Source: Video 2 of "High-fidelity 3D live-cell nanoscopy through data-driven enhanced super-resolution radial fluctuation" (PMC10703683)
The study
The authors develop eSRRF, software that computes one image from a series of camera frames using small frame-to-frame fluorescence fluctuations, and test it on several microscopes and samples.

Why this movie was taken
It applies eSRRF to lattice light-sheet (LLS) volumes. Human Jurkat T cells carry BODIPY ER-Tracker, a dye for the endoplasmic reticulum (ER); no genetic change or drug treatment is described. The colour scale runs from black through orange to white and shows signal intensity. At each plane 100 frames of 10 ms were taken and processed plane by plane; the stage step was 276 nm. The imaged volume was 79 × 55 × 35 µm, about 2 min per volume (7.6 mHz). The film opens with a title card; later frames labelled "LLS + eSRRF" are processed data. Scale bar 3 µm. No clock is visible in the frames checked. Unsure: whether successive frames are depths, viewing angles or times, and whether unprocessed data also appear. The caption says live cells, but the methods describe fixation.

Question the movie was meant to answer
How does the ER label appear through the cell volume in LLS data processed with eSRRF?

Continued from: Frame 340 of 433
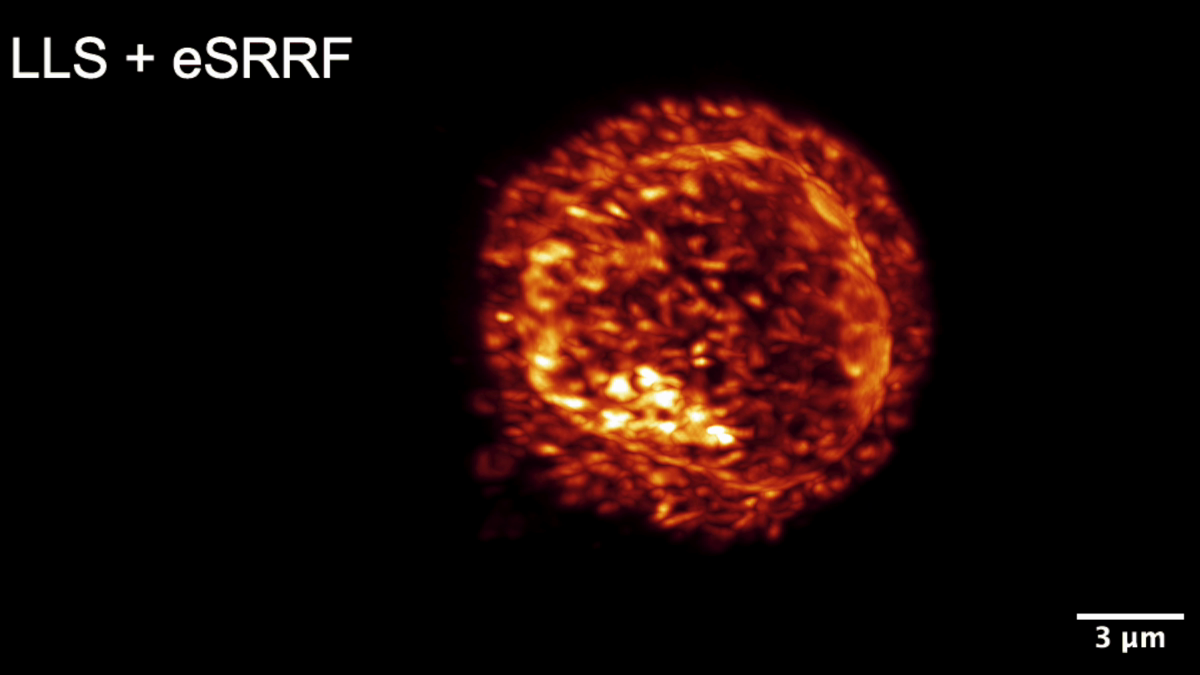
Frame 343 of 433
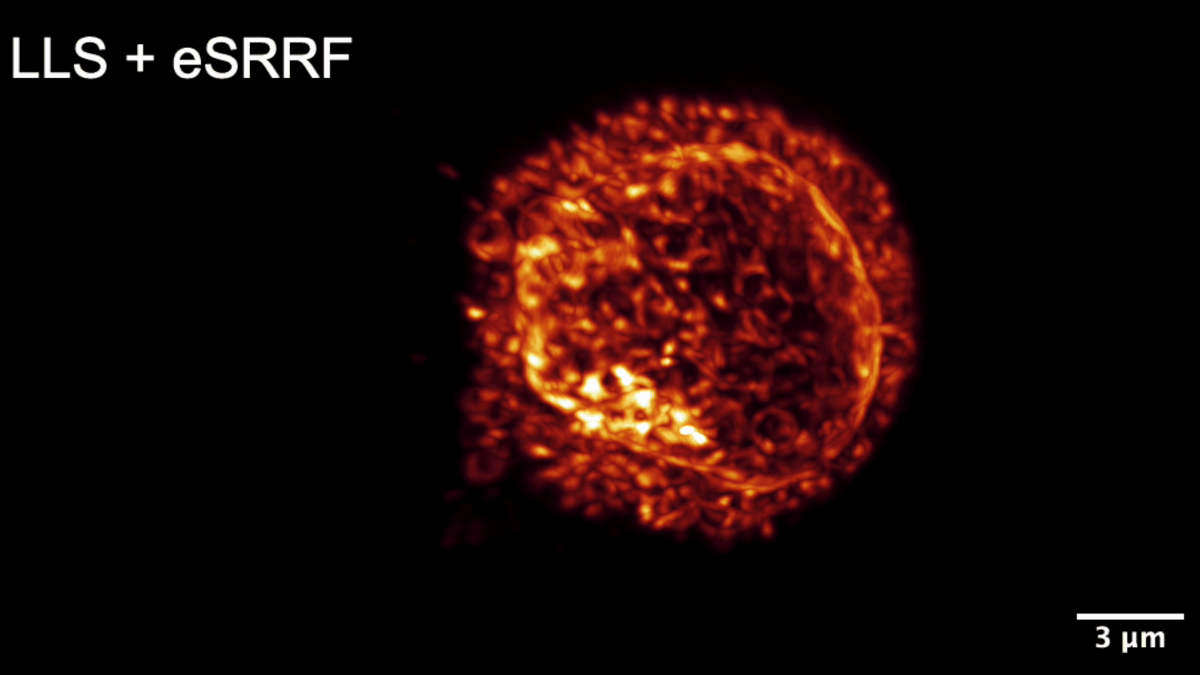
The ER and nuclear envelope have now been carried almost once around: the view comes to within a few degrees of the one from which this turn began, and the same parts return to nearly the same places. The bright cluster, the small doublet over the nucleus, the outlying punctum among the lobes and the hollow rings are all recognisable, so nothing was visibly rearranged on the way. The far envelope sharpens into a thin, nearly unbroken curve while shifting only about 0.2 µm, as expected near profile, and its hazy inner patches shrink. The nucleus remains about 10 µm across, with about 1 µm of cytoplasm beyond that wall.

A strand nearly 1 µm long again stands out from the far envelope across this rim, at the same level as the strand seen before the turn. It is probably the same structure, which favours a real ER tubule or edge-on sheet over chance overlap, although its join to the outer nuclear membrane is still unresolved.

The bright puncta move together by about 0.7 µm and the doublet by about 0.9 µm, against 0.3 µm for the lobe-side envelope, so both probably lie at another depth. A ring about 1.2 µm across sharpens over the lower nucleus, and another emerges by the lobes. They are probably dye-bearing membrane around mitochondria or vesicles, resolved by the angle rather than newly formed.

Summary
This Jurkat cell's ER forms a thin shell around a large nucleus. The ER is continuous with the nuclear envelope and, in cells generally, makes proteins and lipids and stores calcium. ER-Tracker reports dye-bearing membrane here, not ER activity. After the title card, the cell appears in LLS and makes one full turn (frames 106-198), returning to a nearly identical image. Held views then alternate between LLS and eSRRF (about 198-254). The eSRRF cell rocks slightly, then makes almost one full turn the same way round as the first (to 343), and the last view stays still to the end (433). The nucleus, about 9.5-10 µm across and nearly central in a cell body about 12.5 µm wide, seems to close at frames 284 and 321 and reopen at 310 and 343, as opposite walls of a rigid shell cross in projection. Bright bodies beside it, rings about 1 µm across, a short strand on the envelope and surface lobes all return with the view. I saw no convincing ER remodelling, envelope breakdown or organelle transport. That does not show the ER was static: the exact return of the LLS view indicates viewing angles on one volume, with no real time course, whether the cell was live or fixed.

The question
The movie answers this partly. In open views (frames 217, 310, 343), eSRRF shows the ER label as a thin, nearly closed nuclear envelope inside a rim mostly 1-2 µm thick, wider where lobes project, made of spots, short strands and rings; the saturated LLS mass (198) resolves into puncta. Structures present in both versions, such as the gap in the mass, the strand and some rings, support real detail, although both versions probably come from the same recording and so are not independent tests. Side views (284, 321) show the label on all sides of the nucleus but as streaks, probably from poorer axial resolution. Still missing are individual planes, certainty that spots are not fragmented continuous ER, and proof that all the dye marks ER. In another movie of this study, eSRRF shows a lumenal ER marker in COS-7 cells as a continuous network, so processing alone need not break ER into spots, but that is a flatter cell, another label and another microscope.

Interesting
1. The bright puncta cluster beside the nucleus, near the lobed side. They could be lysosomes, vesicles or lipid droplets collecting dye near the centrosome, which resting lymphocytes tether to the nucleus (PMC4802043), or dense ER. I am fairly sure there are several bodies, because they shift at different rates, but unsure of identity. Co-label LAMP1, a lipid-droplet dye, pericentrin and a genetically encoded ER marker.

2. Dye-bearing rings about 1 µm across surround dim contents. They may be ER wrapped around mitochondria, which could support calcium or lipid exchange, vesicle membranes, or open meshes of the ER network, which are of similar width in the COS-7 movie. I am moderately sure the larger rings are real, since some appear in LLS. Add a mitochondrial dye and an ER marker, then check by correlative electron microscopy.

3. Hollow lobes lie along one side of the cell. They could be blebs, attached vesicles or a fixation effect. Confidence is low, because no growth or retraction is visible. Label plasma membrane and actin, and follow living cells before and after fixation, with a blebbistatin control.

